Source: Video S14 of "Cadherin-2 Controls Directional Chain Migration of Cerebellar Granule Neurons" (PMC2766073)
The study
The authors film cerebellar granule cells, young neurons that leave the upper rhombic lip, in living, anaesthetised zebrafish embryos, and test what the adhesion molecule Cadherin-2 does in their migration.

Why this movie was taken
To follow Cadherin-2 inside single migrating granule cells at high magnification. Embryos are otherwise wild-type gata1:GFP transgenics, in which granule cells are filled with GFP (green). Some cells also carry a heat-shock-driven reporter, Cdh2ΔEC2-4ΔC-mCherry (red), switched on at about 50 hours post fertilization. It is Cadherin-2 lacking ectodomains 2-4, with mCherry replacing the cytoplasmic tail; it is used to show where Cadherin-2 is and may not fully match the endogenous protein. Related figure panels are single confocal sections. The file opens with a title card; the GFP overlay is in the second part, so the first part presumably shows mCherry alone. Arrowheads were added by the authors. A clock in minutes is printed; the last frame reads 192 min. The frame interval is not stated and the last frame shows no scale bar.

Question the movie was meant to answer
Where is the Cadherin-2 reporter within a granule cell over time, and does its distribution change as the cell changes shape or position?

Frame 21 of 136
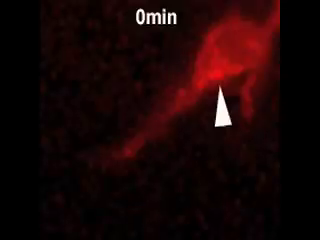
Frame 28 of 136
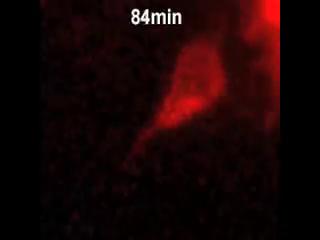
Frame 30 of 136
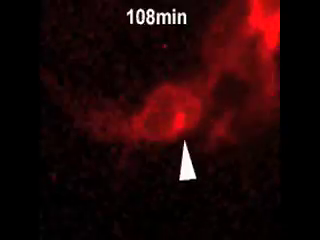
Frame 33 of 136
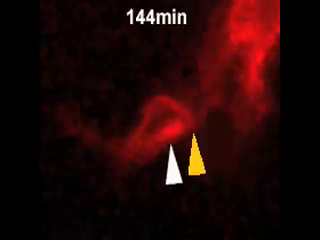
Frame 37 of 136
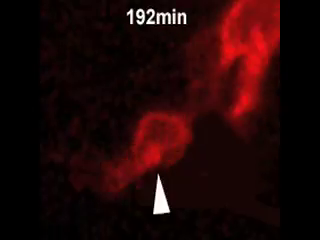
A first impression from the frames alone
The nucleus apparently overtakes a nearly stationary Cadherin-2 pool within one 12 min step. Frames: at 84-96 min the reporter caps the front of the dim presumed nucleus while the soma advances into a spindle. By 108 min the soma's rear has moved forward while its front barely moves, the cell is round, and a compact bright bar lies behind the dim zone, close to where the cap was. Established knowledge: cultured mouse granule neurons slide the soma past JAM-C and Cadm3 adhesions (PMC4289176), whereas a Golgi or centrosome pool usually leads the nucleus. Inference: the pool may be a fixed surface contact that the nucleus is pushed past, so the reporter may mark the substrate-held point of the cell. A Golgi or endosomal pool overtaken by the nucleus, or cell roll, would look similar.

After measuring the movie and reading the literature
Neuron body passes its cadherin patch
In one migrating zebrafish granule neuron (one event), a bright patch of a Cadherin-2 reporter switches from ahead of to behind the presumed nucleus within 12 minutes, while the cell body moves forward more than the patch moves in any direction; what holds the patch, and whether it is on the cell surface, was not tested.

Migrating granule neurons move in steps: the leading process extends, then the cell body and nucleus follow. In one cell, and one step, we asked whether a bright Cadherin-2 reporter pool is carried back between steps or is passed by the cell body. The decisive tests (surface-only probe, nuclear and Golgi markers, stacks with a fixed landmark) cannot be run on these data.

The reversal is real in 1 of 1 event. Until 96 min the pool lies ahead of the dim, presumed nuclear zone; at 108-132 min it lies behind; by 156 min it is ahead again. From 96 to 108 min the pool shifts about 4.5 px and the soma centroid advances about 14 px. The claims that the front barely moves and that the cell rounds up failed: both edges advance about 13 px and mask shape hardly changes.

Video S11 is the same recording, rotated 90 degrees, half scale, clock 24 min earlier, so it checks cropping and is not a second case. There the pool moves 0.9 px and the centroid 6.9 px. Correction weakens this: against the GFP cell mass the pool slips back 1-3 px while the soma advances 4-6; against the red neighbour, about 4 against 5. Both references move. The soma moves more than the pool in every version, but 'nearly stationary' holds firmly only in raw coordinates.

From 96 to 168 min the pool is 2-6 px from a bright neighbour's edge. That favours a contact only weakly, since the whole cell lies on this neighbour. At 108 min the bar is well inside the outline; the reporter itself cannot bind strongly; and the pool travels with the cell before and after. The authors warn of Golgi reporter, and a Golgi pool passed by the nucleus would look alike. Focus varies, yet pool order differs between 84 and 120 min, when the neighbour is bright. Roll is not excluded. In the only independent movie, S15, surface clusters go forward and no overtaking is seen.

The paper already reports front bias in elongation, rear bias at rest, and return to the rear. It calls this relocation and, in what we read, does not compare pool and soma displacement. Cultured mouse granule neurons slide past JAM-C and Cadm3 plaques, so the kind is known. What is new is one displacement comparison in vivo.

Judgement: contact-held sliding about 40%, Golgi or endosome 30%, true relocation 20%, roll or focus 10%.

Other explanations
1. Golgi, secretory or endosomal pool overtaken by the nucleus, about 30%. For: fresh heat-shock expression; compact bar inside the soma; earlier pool just ahead of the nucleus; the authors warn that Golgi reporter may affect their counts. Against: pool lies by the neighbour's edge from 96 to 168 min and becomes a strip on that side at 132-156 min. Not excluded.
2. Rearward transport or turnover of Cadherin-2 (the authors' 'relocated again into the rear'), about 20%. For: 1-4 S11 px of backward movement after drift correction, about 6 px backward in the S14 overlay; the diffuse 96 min cap and the compact 108 min bar cannot be identified as the same material. Against: soma advance is the larger part under each reference tried, but only narrowly under one.
3. Cell roll or focal change, about 10%. For: single sections; the neighbour's GFP is dimmer at 96 and 108 min than at 84 and 120; the bright disc over the cell is gone between 60 and 72 min; the dim zone jumps more than the soma. Against: 96 and 108 are dim together, and pool order differs between 84 and 120 min, when the neighbour is bright. Roll is not excluded.
4. Display, noise or splice artefact: very unlikely, since both S14 renderings and S11 show the switch.

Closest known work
Nearest: PMC4289176 (opened, selected passages): cultured mouse cerebellar granule neurons; JAM-C and Cadm3 pHluorin plaques begin in the leading process and the soma slides past them. Same geometry, with surface-specific probes; differs in molecule, species and culture.
PMC2766073 (opened, source): same movie; cyclic front-to-rear redistribution and model, called relocation; pool movement is not separated from soma movement.
PMC5331215 (opened, selected passages): JAM-C puncta in the drebrin-rich proximal leading process, proposed as traction contacts; no overtaking in passages read.
PMC9658458 (opened by keyword only, no match).
PMC4920171 (not opened): Cdh2/4 needed for nucleokinesis in mouse cortex. PMC5002984 (not opened): N-cadherin endosomal trafficking in migrating neurons, bearing on the vesicle rival.
Nucleus overtaking the centrosome in zebrafish hindbrain and mouse granule neurons is recalled only; two searches did not retrieve it.
Left as new: a displacement comparison for one Cadherin-2 reporter pool in one cell in a living embryo.

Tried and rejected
First soma segmentation merged with the red neighbour after 96 min and was discarded; replaced by an opened mask with the neighbour cut off. Phase correlation on small S14 green regions was upset by moving arrowheads and not used. S14 to S11 fits with a vertical flip or up to 45 degrees were ambiguous; 90 degrees with a -24 min clock gave the match (several offsets score close, but -24 is the most consistent and agrees with the images). Pure drift as the whole explanation was rejected: S11 reference drift is 2-3 px against a raw centroid shift of about 7 px. But drift does erode the stationarity claim (see details). S11 masks sometimes include neighbour GFP bleed-through; three thresholds were compared.

